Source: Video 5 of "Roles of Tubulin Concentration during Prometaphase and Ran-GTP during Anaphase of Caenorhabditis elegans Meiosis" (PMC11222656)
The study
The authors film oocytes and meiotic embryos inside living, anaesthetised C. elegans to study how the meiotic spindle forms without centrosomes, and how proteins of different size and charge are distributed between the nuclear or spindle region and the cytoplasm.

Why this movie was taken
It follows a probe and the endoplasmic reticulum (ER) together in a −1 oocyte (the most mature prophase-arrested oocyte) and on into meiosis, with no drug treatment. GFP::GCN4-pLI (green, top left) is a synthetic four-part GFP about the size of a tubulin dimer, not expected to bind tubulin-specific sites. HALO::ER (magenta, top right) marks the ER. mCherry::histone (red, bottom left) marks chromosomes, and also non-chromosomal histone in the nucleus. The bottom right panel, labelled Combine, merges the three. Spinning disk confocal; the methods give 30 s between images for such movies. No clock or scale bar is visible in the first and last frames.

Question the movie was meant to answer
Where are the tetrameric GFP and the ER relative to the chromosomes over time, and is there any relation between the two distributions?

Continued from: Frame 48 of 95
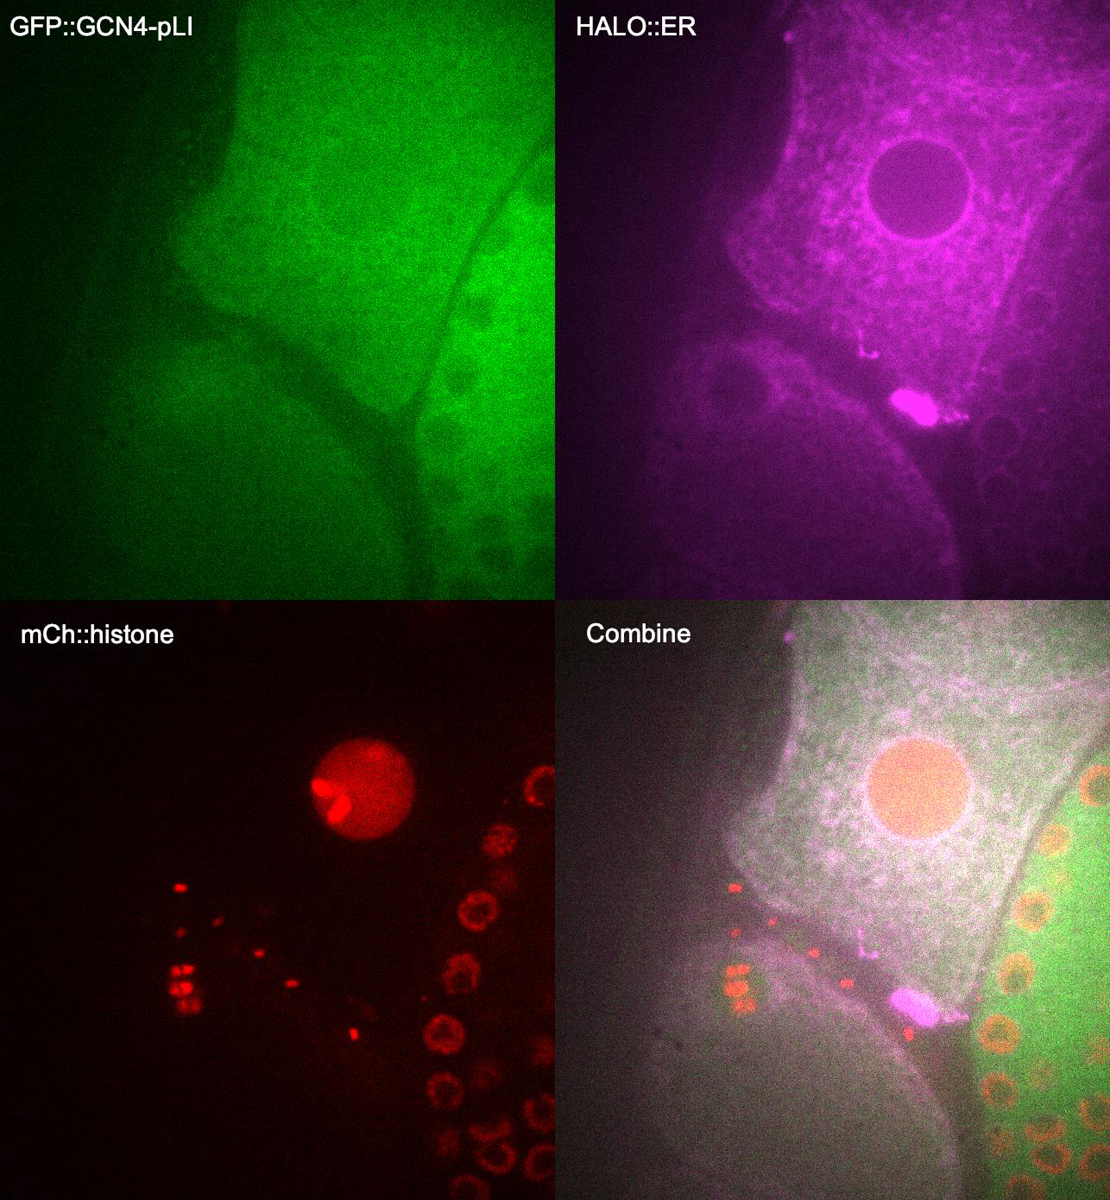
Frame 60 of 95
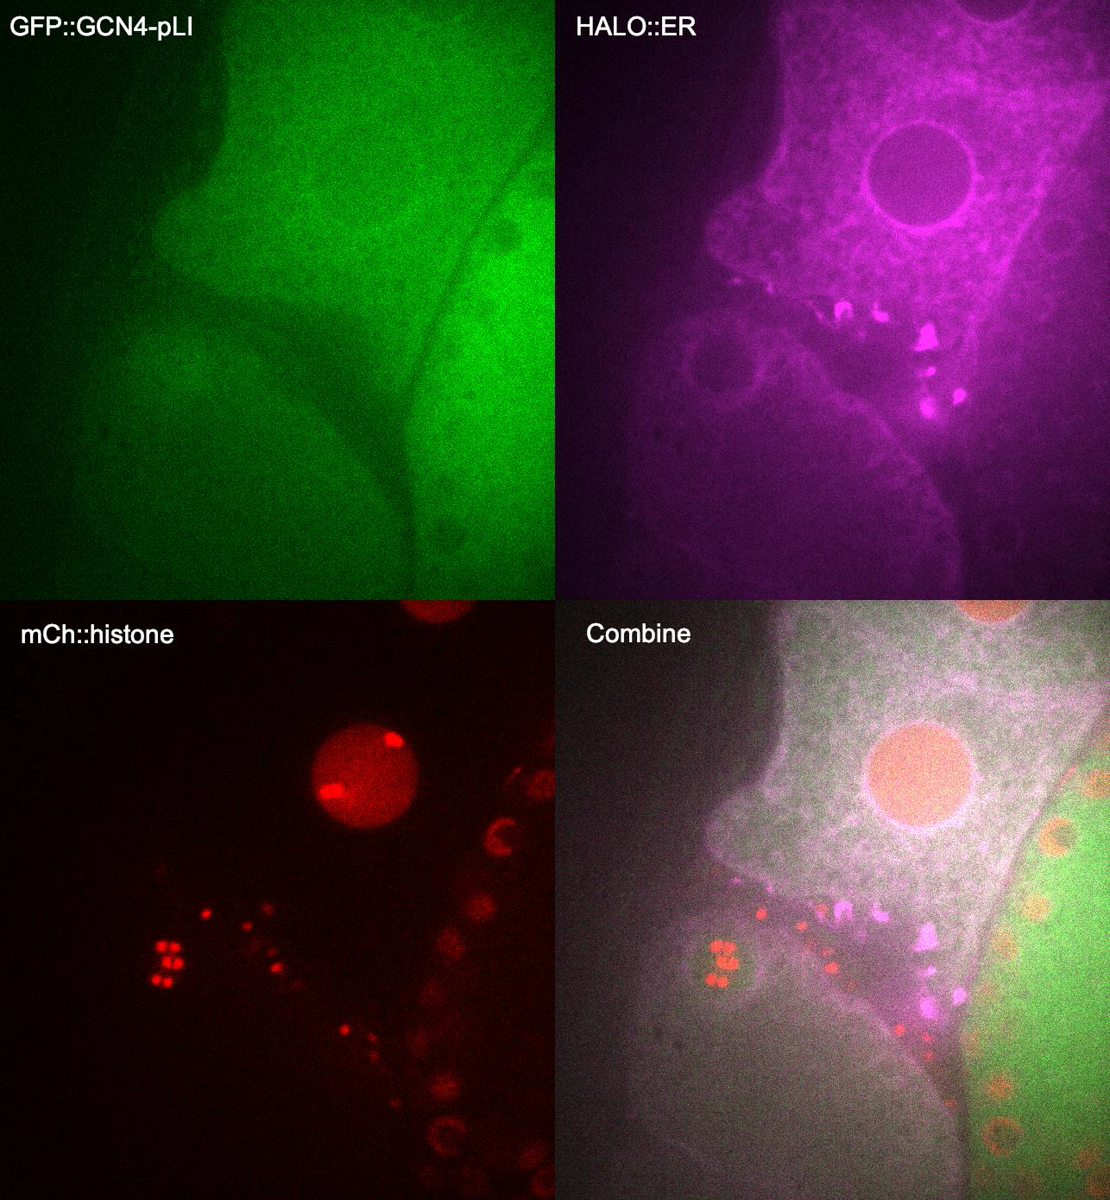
The ovulated oocyte is holding its meiosis I chromosomes at what looks like metaphase. Through about six minutes, three two-lobed bivalents stay side by side, forming a neat ladder by frames 54–56 that is slightly staggered now. Distances within the lobe pairs barely change, so homologs have not begun to part. Probably cohesin still joins them while opposing spindle forces keep the array aligned. The tilts may reflect small spindle rotations or slice changes.

ER marker forms a clear, rounded rim around a pocket wider than the chromosomes. Faint GFP::GCN4-pLI excess persists there, spreading beyond the rim and not following the bivalents. This enclosure is therefore maintained on the assembled spindle, rather than being a passing remnant of breakdown.

The −2 oocyte remains arrested, and its proximal tip has drawn back, widening the sperm-containing gap. The ER-bright clump gives way to separate fragments there; somatic tissue may be unfolding, but germline nuclei blur as the plane shifts, so it may simply be a different slice.

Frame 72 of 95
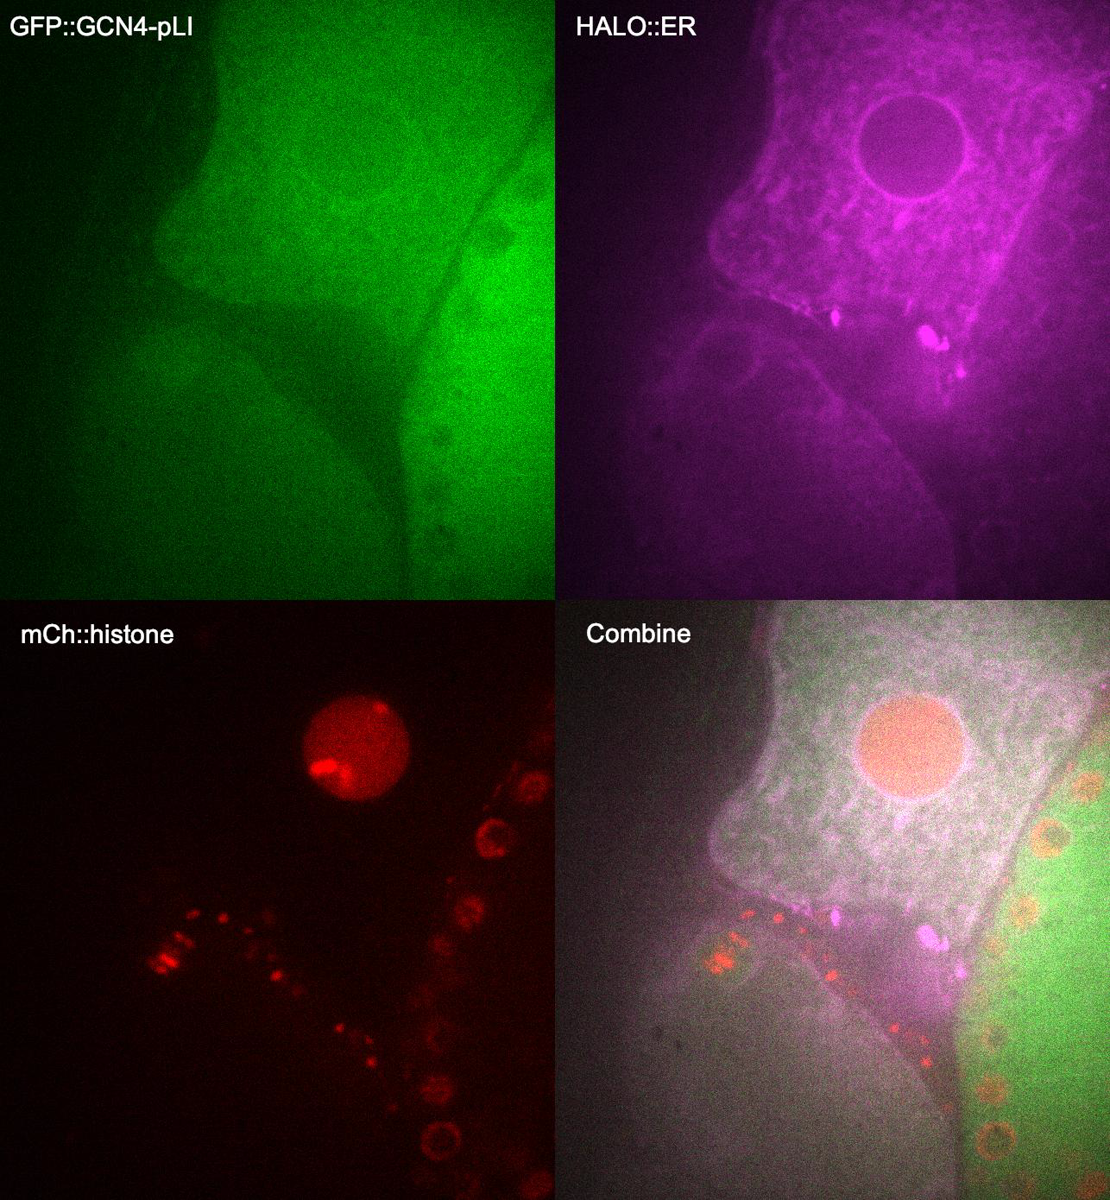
The ovulated oocyte still appears to hold its homologs together in meiosis I, while its spindle region turns. The bivalents' long axes, roughly parallel to the cortex facing the −2 oocyte at frame 60, swing by about 30° over these six minutes. The row tilts with them, so the spindle has probably rotated as a unit, or been carried by a rolling oocyte. No two separating chromosome sets appear; the broken, blurred lobes by frame 72 fit tilt out of plane better than anaphase. *C. elegans* meiosis I spindles are known to shorten and turn perpendicular to the cortex before anaphase (PMC7571700), so this may be the start of that turn, though the spindle is not end-on yet.

ER marker outlines the pocket less completely after about frame 68, which could be remodelling or a shallower slice, but an ER-poor centre remains. The GFP::GCN4-pLI excess does not fade with the rim: it stays at a tenth or more above the nearby cytoplasm. A complete rim in the slice is therefore not required for the tetramer to stay enriched.

The −2 nucleus retreats from the oocyte's proximal end, perhaps early migration, although the next nucleus also leaves view, so the row may be shifting. ER there becomes streakier, yet free histone remains confined and no tetramer excess appears.

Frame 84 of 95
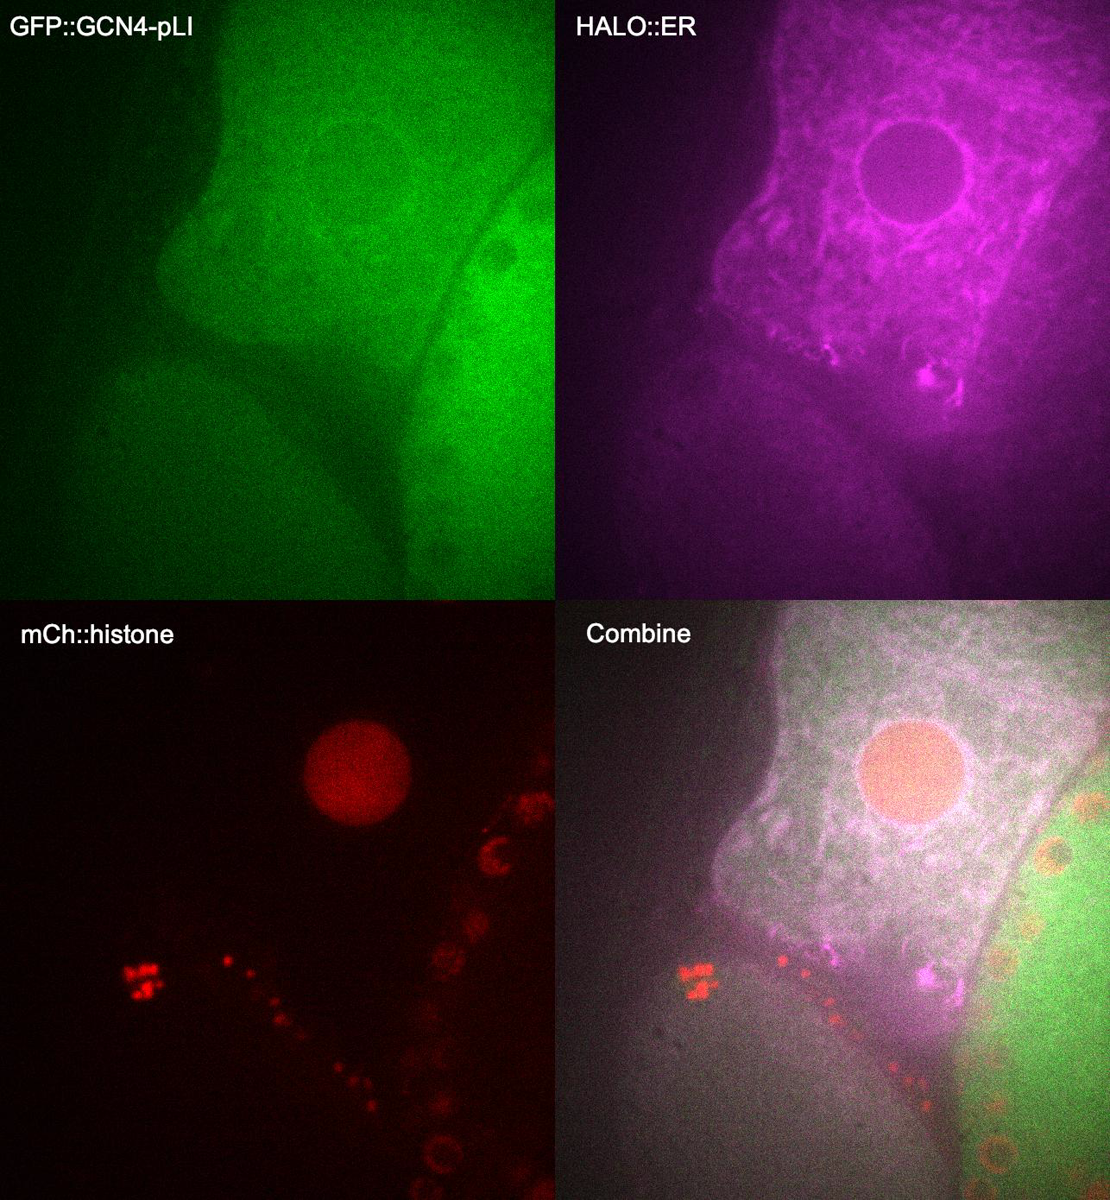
The ovulated oocyte completes its spindle turn and enters anaphase I. At frames 75–80 the chromosomes are sharp again as three parallel two-lobed rods packed side by side, with another partly overlapping: still a metaphase array in side view. Their axes keep turning, from about 40° to about 70° away from the nearby cortex facing the −2 oocyte, so the spindle swings nearly end-on to it. The rods blur and break at frames 81–82. By frames 83–84 the lobes regroup into two rows, one nearer the cortex, about 1.5 times as far apart as the lobes within a bivalent. That fits homologs starting to part along the rotated axis, probably because separase has cut the cohesin between them.

ER marker is still reduced around the array through frames 75–82, though its rim is fainter, and GFP::GCN4-pLI is at its clearest there, 15–20% above the surroundings. The bivalents stand out as slightly darker bodies within it, further evidence against chromosome binding. As the rows separate at frames 83–84 both patterns lose definition.

The −2 oocyte remains arrested: its bivalents leave the plane, but free histone stays confined behind a smooth ER rim, without tetramer excess.

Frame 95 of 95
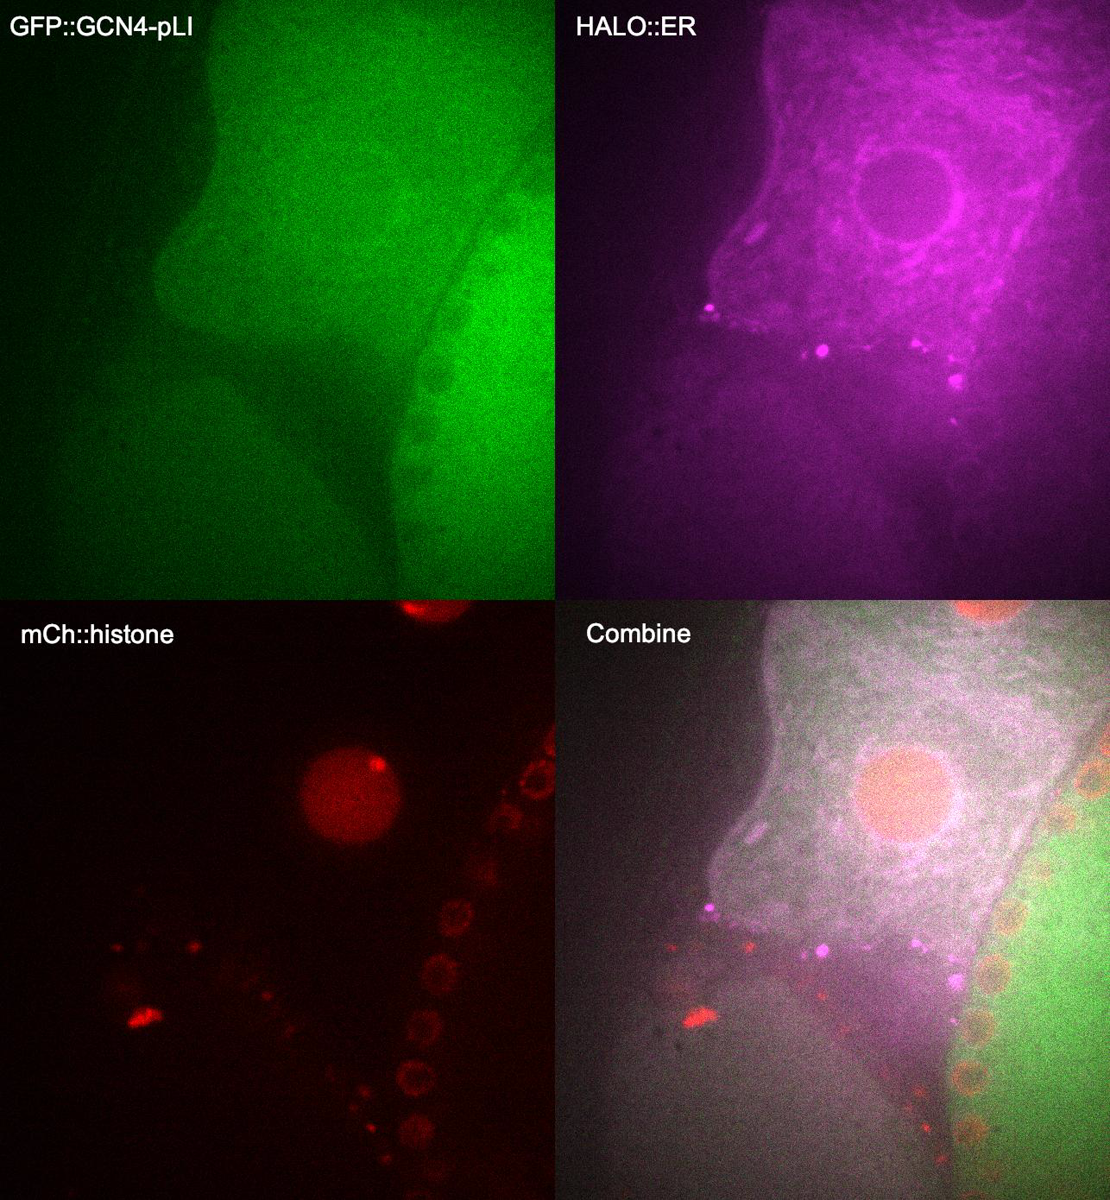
The ovulated oocyte moves its homologs apart in anaphase I: one set stays close to the cortex facing the −2 oocyte, while the other moves deeper into the cytoplasm. Two parallel plates are clear by frame 86, and their spacing, already opening at frame 84, nearly doubles by frame 89, within about two and a half minutes, then changes little. The spindle is probably pushing or pulling the freed homologs apart along the axis it turned to beforehand. The outer set fades to a haze by frame 95 while the inner plate stays bright. It has probably tilted or moved out of plane, perhaps toward a first polar body, but extrusion is not shown.

The ER-marked pocket and the GFP::GCN4-pLI excess are lost together as the homologs part. ER fills in around the chromosomes by about frames 86–90, and over the same frames the tetramer falls to the level of the cytoplasm around it, although the chromosomes remain in focus. This fits the tetramer following an ER-poor space rather than chromatin, although weak signal and nearness to the cortex blur the exact timing, and neither marker shows which change drives the other.

The −2 oocyte stays arrested, with free histone confined and no clear tetramer excess.

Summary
In *C. elegans*, the −1 oocyte leaves prophase, ovulates and segregates homologs on a spindle built without centrosomes. Times assume 30 s per frame. Free histone stayed behind a smooth ER rim until about 6 min, leaked slowly, then fell steeply at 10–12 min while that rim still looked continuous, so permeability changed before the membranes collapsed. GFP::GCN4-pLI rose inside the ER-poor space over the same minutes, from about 2% below cytoplasm to 9% above by 12 min and 14–18% by 16 min. The rim turned ragged and the bivalents clustered at 16–17 min, as the oocyte detached from its −2 neighbour; ovulation was under way by 17.5 min. At 21–21.5 min the oocyte was pushed further away past the sperm, probably on its way to the uterus. Bivalents formed ordered two-lobed rows by 22.5–23.5 min and held a metaphase-like array until about 39.5 min, inside an ER-poor pocket. Over the last ten minutes of this the array turned, until nearly end-on to the nearby cortex. Homologs began to part at about 41 min and were well separated by 44 min. Fertilisation and polar body extrusion were not shown. The −2 oocyte stayed arrested throughout.

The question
The movie answers this largely. From breakdown through metaphase I, the tetramer is modestly enriched in the ER-poor volume around the chromosomes whenever that volume is in focus (frames 22–35, 37–41, 44–82). It fills or slightly exceeds that volume without outlining the bivalents, which sit off-centre at frame 35 and look slightly darker than their surroundings at frames 32–33 and 75–80. Its distribution is therefore roughly complementary to the ER, with no sign of chromosome binding. ER exclusion alone is not enough: intact prophase nuclei exclude ER yet show no tetramer excess (frames 1, 48, 95), and enrichment appears only as the nucleus becomes permeable. Pocket and excess then disappear together as homologs part (frames 83–90), although the chromosomes stay in focus. Plane changes (frames 36, 43) and weak signal limit finer timing. Causation is untested.

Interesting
1. Tetramer enrichment began together with free-histone loss, although ER had been excluded all along. The intact envelope may hold the tetramer below the level the ER-poor space would take up. I am fairly sure of the coincidence, less of the cause. Photobleaching the space before and after breakdown, with inert probes of several sizes, would test it.

2. Pachytene nuclei look depleted of the tetramer, whereas diakinesis nuclei nearly match their cytoplasm. Envelope permeability may increase during oocyte growth, or the tetramer may enter slowly. The contrast is clear, but out-of-focus cytoplasm may hide some exclusion in oocytes. Photobleaching nuclei at each stage, with quantified ratios, would test it.

3. The ER-poor pocket and the tetramer excess lasted through the spindle's turn and vanished within about the same two to four minutes, as homologs parted. ER moving in may displace the tetramer, or anaphase may change both. I am fairly confident that both are lost, but not of their order. Volumetric imaging aligned to homolog separation, or forcing ER into the metaphase spindle, which has been done with ER-linked kinesin motors (PMC12495482), while watching the tetramer, would separate these.

